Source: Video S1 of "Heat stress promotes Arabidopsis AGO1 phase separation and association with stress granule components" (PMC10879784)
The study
The authors use plants carrying fluorescently tagged proteins to ask where the silencing protein AGO1 is located in root tip cells before, during and after a 37°C heat stress, and how heat affects its activity.

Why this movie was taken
It accompanies the still images comparing AGO1 with SGS3, a protein that marks siRNA bodies (cytoplasmic structures without a membrane). Living root cells of Arabidopsis seedlings express mCherry-AGO1 and SGS3-GFP. Green is presumably SGS3-GFP and magenta presumably mCherry-AGO1; the colours are not stated. The text cites the movie for seedlings kept 30 min at 37°C, but its own caption does not state the treatment. It is a single confocal slice, one merged panel, with 6 time points at 10 s intervals; each time point is repeated over many video frames. No clock is printed. Scale bar 10 µm.

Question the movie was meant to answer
How are the AGO1 and SGS3 signals distributed in the cells, and how do they behave relative to each other over time?

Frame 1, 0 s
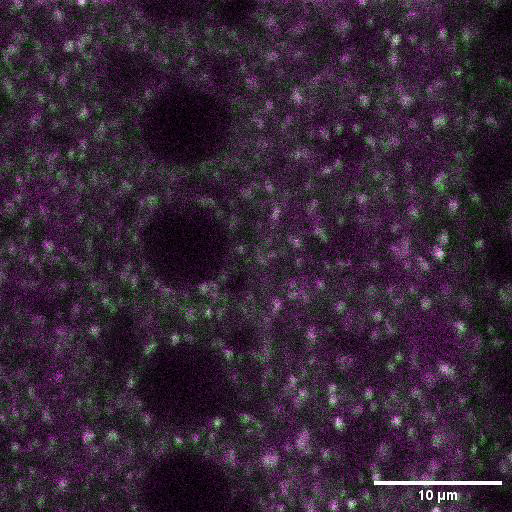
These are living Arabidopsis root cells in which two partners in RNA silencing are tagged. AGO1 loads microRNAs and siRNAs and uses them to cleave or repress matching transcripts. In earlier work, SGS3 works with the polymerase RDR6 to make the double-stranded RNA from which new siRNAs are cut. SGS3 gathers in siRNA bodies, membraneless condensates that associate with stress granules under heat but also occur at a low level in unstressed roots [PMC8456008]. The movie asks whether AGO1 shares these bodies and whether the two proteins stay together.

The cells already hold many cytoplasmic condensates, most of them around 0.6 µm across, close to what the microscope can resolve. This fits the 30 min at 37°C cited in the text, but without an unheated frame I cannot credit heat with forming them. Roughly three quarters of the clear foci of either protein coincide with a focus of the other, against about one in twenty expected by chance, so AGO1 and SGS3 share most of these bodies. The rest are dominated by one protein. The two signals are offset by about 0.1 µm in much the same direction across the tissue, which points to channel registration rather than subdomains inside the bodies. AGO1 also remains diffuse in the cytosol, so only part of the pool is condensed. SGS3 is nearly absent from the row of round compartments 6–7 µm wide, probably nuclei, one per cell along a file; AGO1 signal there is about half the cytoplasmic level or less, some of it perhaps out-of-focus light. Several foci lie close to their edges.

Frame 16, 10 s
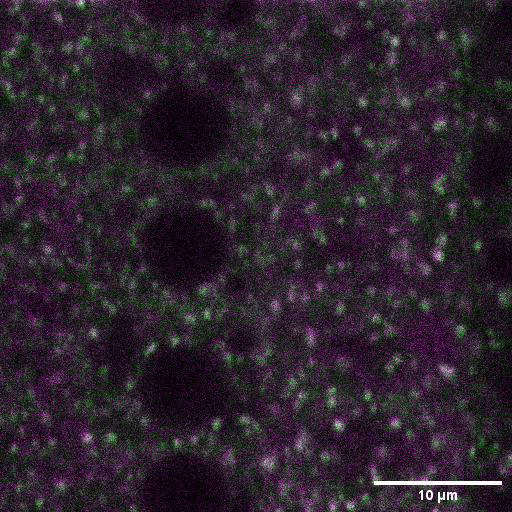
The condensates are stable bodies that stay nearly in place, with AGO1 and SGS3 remaining together for at least 10 s. Nearly all the brightest foci can be found again, including close pairs that neither fuse nor separate. Condensates and nuclei shift together by about 0.14 µm, which is tissue or stage drift. Beyond that, a typical focus moves only about 0.1 µm and a few move up to about half a micrometre, which fits confined jostling in crowded cytoplasm rather than long transport. Fainter ones that appear or fade could be crossing the optical slice, so I cannot call that assembly or dissolution.

The clearest change is dimming: mCherry-AGO1 loses about a sixth of its signal and SGS3-GFP about a twentieth, so most shared foci now look slightly richer in SGS3. The diffuse cytosol and nuclear regions dim too, so this is probably bleaching and not AGO1 leaving the bodies. AGO1-rich and SGS3-rich foci largely keep their rank, and AGO1 stays diffuse between them. mCherry signal also fills a persistent SGS3-poor patch in the neighbouring tissue. The small offset between the two proteins keeps the same direction, again fitting channel registration. Molecules could still exchange within these steady bodies; that would need photobleaching.

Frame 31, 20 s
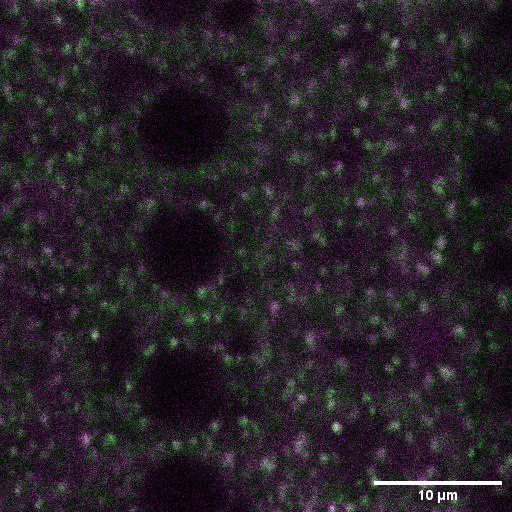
The AGO1 and SGS3 condensates persist as separate bodies, so their association has now lasted at least 20 s. They drift with the nuclei by another 0.14 µm and shift only about 0.1 µm against the surrounding cytoplasm, and close pairs still neither merge nor part. Closeness alone therefore does not make them coalesce on this timescale, perhaps because they are viscous or held by surrounding cytoplasm.

Both signals dim again, and mCherry-AGO1 still fades faster: the cytoplasm keeps about three quarters of its starting mCherry and nine tenths of its GFP. Most shared foci therefore look more SGS3-rich. Some individual foci go the other way, but these departures are small and within what noise would give, so I cannot claim exchange of molecules. Fading that is shared by foci, diffuse cytosol and nuclear regions, and is slower than in the first 10 s, is what bleaching would produce. The mCherry patch poor in SGS3 also persists, which suggests a local region that excludes SGS3 bodies, possibly a grazed organelle.

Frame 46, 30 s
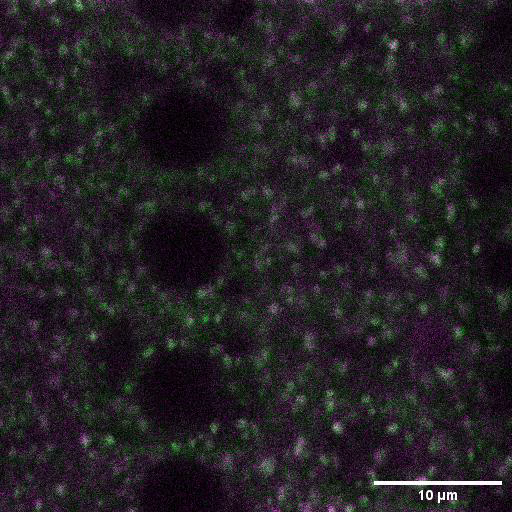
The condensates keep their places and their shared content for a third interval, so AGO1 and SGS3 have now been together in many bodies for 30 s. The brightest shared focus and the close pair above it, below and to the side of the nuclear row, again move with the tissue, and the pair still does not fuse; its two members sit about 1 µm apart.

The protein balance keeps shifting toward SGS3 because mCherry-AGO1 fades faster, now to about two thirds of its starting level while SGS3-GFP keeps nearly nine tenths. Departures of single foci from this common trend go both ways and are probably noise or slight focus change, so they give no sign of directed exchange.

The SGS3-poor patch is a rounded, smooth area about 4 µm wide, unchanged in size since the start. It stands out more because its mCherry has faded less than that of the surrounding cytosol. Other dark compartments nearby are low in both signals, so this one is unusual. A vacuole is possible: in acidic lumens mCherry stays fluorescent and resists degradation while GFP is quenched [PMC6032295], so the signal could be a cleaved tag. Diffuse AGO1 in another region that excludes SGS3 is not ruled out.

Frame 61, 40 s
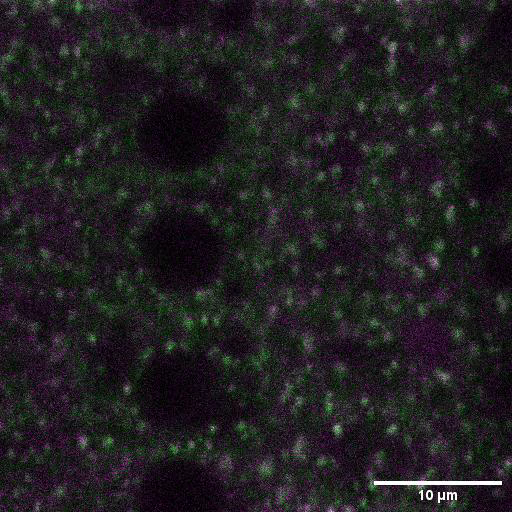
The AGO1 and SGS3 condensates again hold their positions, extending their association to 40 s without visible fusion or lasting separation. The brightest shared focus and the close pair above it move with the tissue by about 0.14 µm, and the pair remains two bodies. Foci look fainter in general because both signals are dimming throughout the cells: the cytoplasm keeps about 60% of its starting mCherry-AGO1 and 84% of its SGS3-GFP. That is probably bleaching, and the foci themselves persist, so it is not dissolution.

Protein balance drifts slightly further toward SGS3 for the same reason. Single foci depart from this in both directions: the lower member of the close pair looks especially SGS3-rich. Such changes are within the scatter expected as the signal weakens.

The SGS3-poor patch keeps its width of about 4 µm, and the foci bordering it barely move. The condensates stay outside its smooth interior, consistent with a membrane-bound compartment, possibly a vacuole, though no membrane marker shows one. Its mCherry signal therefore should not be assumed to be intact, cytosolic AGO1.

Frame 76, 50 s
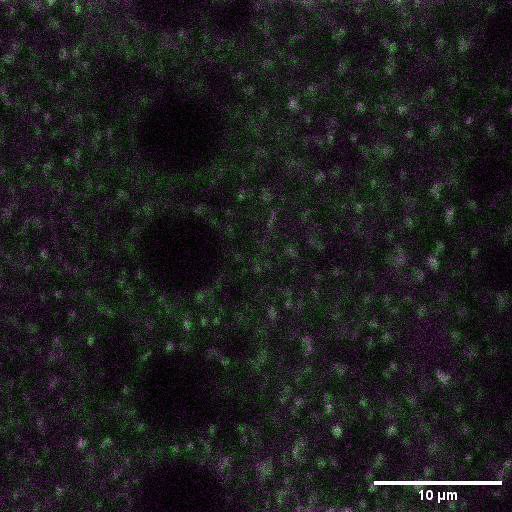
The AGO1 and SGS3 condensates finish the movie as they began, as separate, nearly stationary bodies, many of which hold both proteins throughout the 50 s. Tissue and condensates have drifted together by about 0.7 µm in all, and against that background a typical bright focus ends only about 0.1 µm from where it started. The close pair still has not fused. Displacement grows little with time, which suits bodies confined by crowded cytoplasm or anchored to something, though lasting co-residence shows neither direct binding nor silencing activity.

By now the cytoplasm has lost nearly half of its mCherry-AGO1 signal but less than a fifth of its SGS3-GFP, so the shared bodies look more SGS3-rich than at the start. Bleaching is the likely cause, and the fraction of foci that contain both proteins has not changed. Single foci still vary around this trend: the lower member of the pair, SGS3-rich at 40 s, now looks more mixed, which is probably noise.

The SGS3-poor compartment is as wide as before, about 4 µm. Its mCherry signal keeps about 63% of its starting level against roughly half in the cytosol around it, so it does not fade in step with cytosolic AGO1. That fits a separate pool, with a vacuole still a plausible reading, or a contribution from autofluorescence.

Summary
AGO1 uses small RNAs to silence matching transcripts. In earlier work, SGS3 acts with RDR6 to make the double-stranded RNA for new siRNAs, and it gathers in siRNA bodies [PMC8456008]. From 0 s these root cells hold many cytoplasmic condensates, mostly about 0.6 µm across. About three quarters of the clear foci of either protein coincide with the other, against about 5% by chance; the rest are dominated by one, and some AGO1 stays diffuse. SGS3 is nearly absent from the row of probable nuclei, and AGO1 is low there.

From 0 to 50 s, most bright condensates remain recognisable. They and the nuclei drift together, steadily, by about 0.7 µm; beyond that a typical focus ends only about 0.1 µm from its start. Close pairs neither fuse nor separate.

Both signals dim throughout. The cytoplasm loses about 46% of its mCherry-AGO1 signal and 18% of its SGS3-GFP, fastest at first, in foci, diffuse cytosol and nuclear regions alike. Two companion movies of AGO1 with other granule markers show a similar unequal fading, so bleaching is the likely cause and the growing SGS3 share does not show AGO1 leaving. An SGS3-poor compartment containing mCherry, possibly a vacuole, persists at about 4 µm wide.

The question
AGO1 and SGS3 share most cytoplasmic condensates, with incomplete overlap, and the shared bodies stay together and nearly in place for 50 s. The movie answers this partly. Distribution is clearest at 0 and 10 s, before the signal dims. Persistence shows when 0 s is compared with 30, 40 and 50 s, especially in the bright focus and its neighbours beside the nuclear row. The overlap fraction depends on how faint a focus is counted (about 60–90%), and noise, a small constant offset between channels and a single slice prevent proof of molecular exchange. With no unheated or recovery frames and no treatment stated in the caption, it cannot show that heat caused this arrangement. Channel identities are also presumed.

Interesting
First, neighbouring condensates stay apart for 50 s. They could be gel-like, or liquid but tethered or caged by cytoplasm. In another study, purified AGO1 droplets fused little under crowded conditions [PMC13351726], which would suit a gel-like state. I am confident of the behaviour in the brightest pairs, not of its cause. Photobleaching recovery of each protein, longer imaging and cytoskeletal drugs could separate these.

Second, the SGS3-poor compartment keeps a smooth mCherry signal that fades less than the cytosol's, while other dark compartments nearby lack it. It could be a vacuole holding cleaved tag or AGO1 delivered for degradation, since mCherry tolerates acid that quenches GFP [PMC6032295]; autofluorescence is possible. I am moderately sure it is an organelle. A tonoplast marker, untagged plants, free-tag immunoblots and autophagy mutants would test this.

Third, foci are about one and a half to two times denser just outside the probable nuclei than elsewhere in the same cell file, from 0 to 50 s. Condensates could associate with the nuclear envelope or its connected ER, or simply be crowded into thin cytoplasm there. This rests on about twenty foci around a few nuclei, so I have low confidence in a specific association. Nuclear and ER markers, with three-dimensional imaging compared against randomised focus positions, would test it.

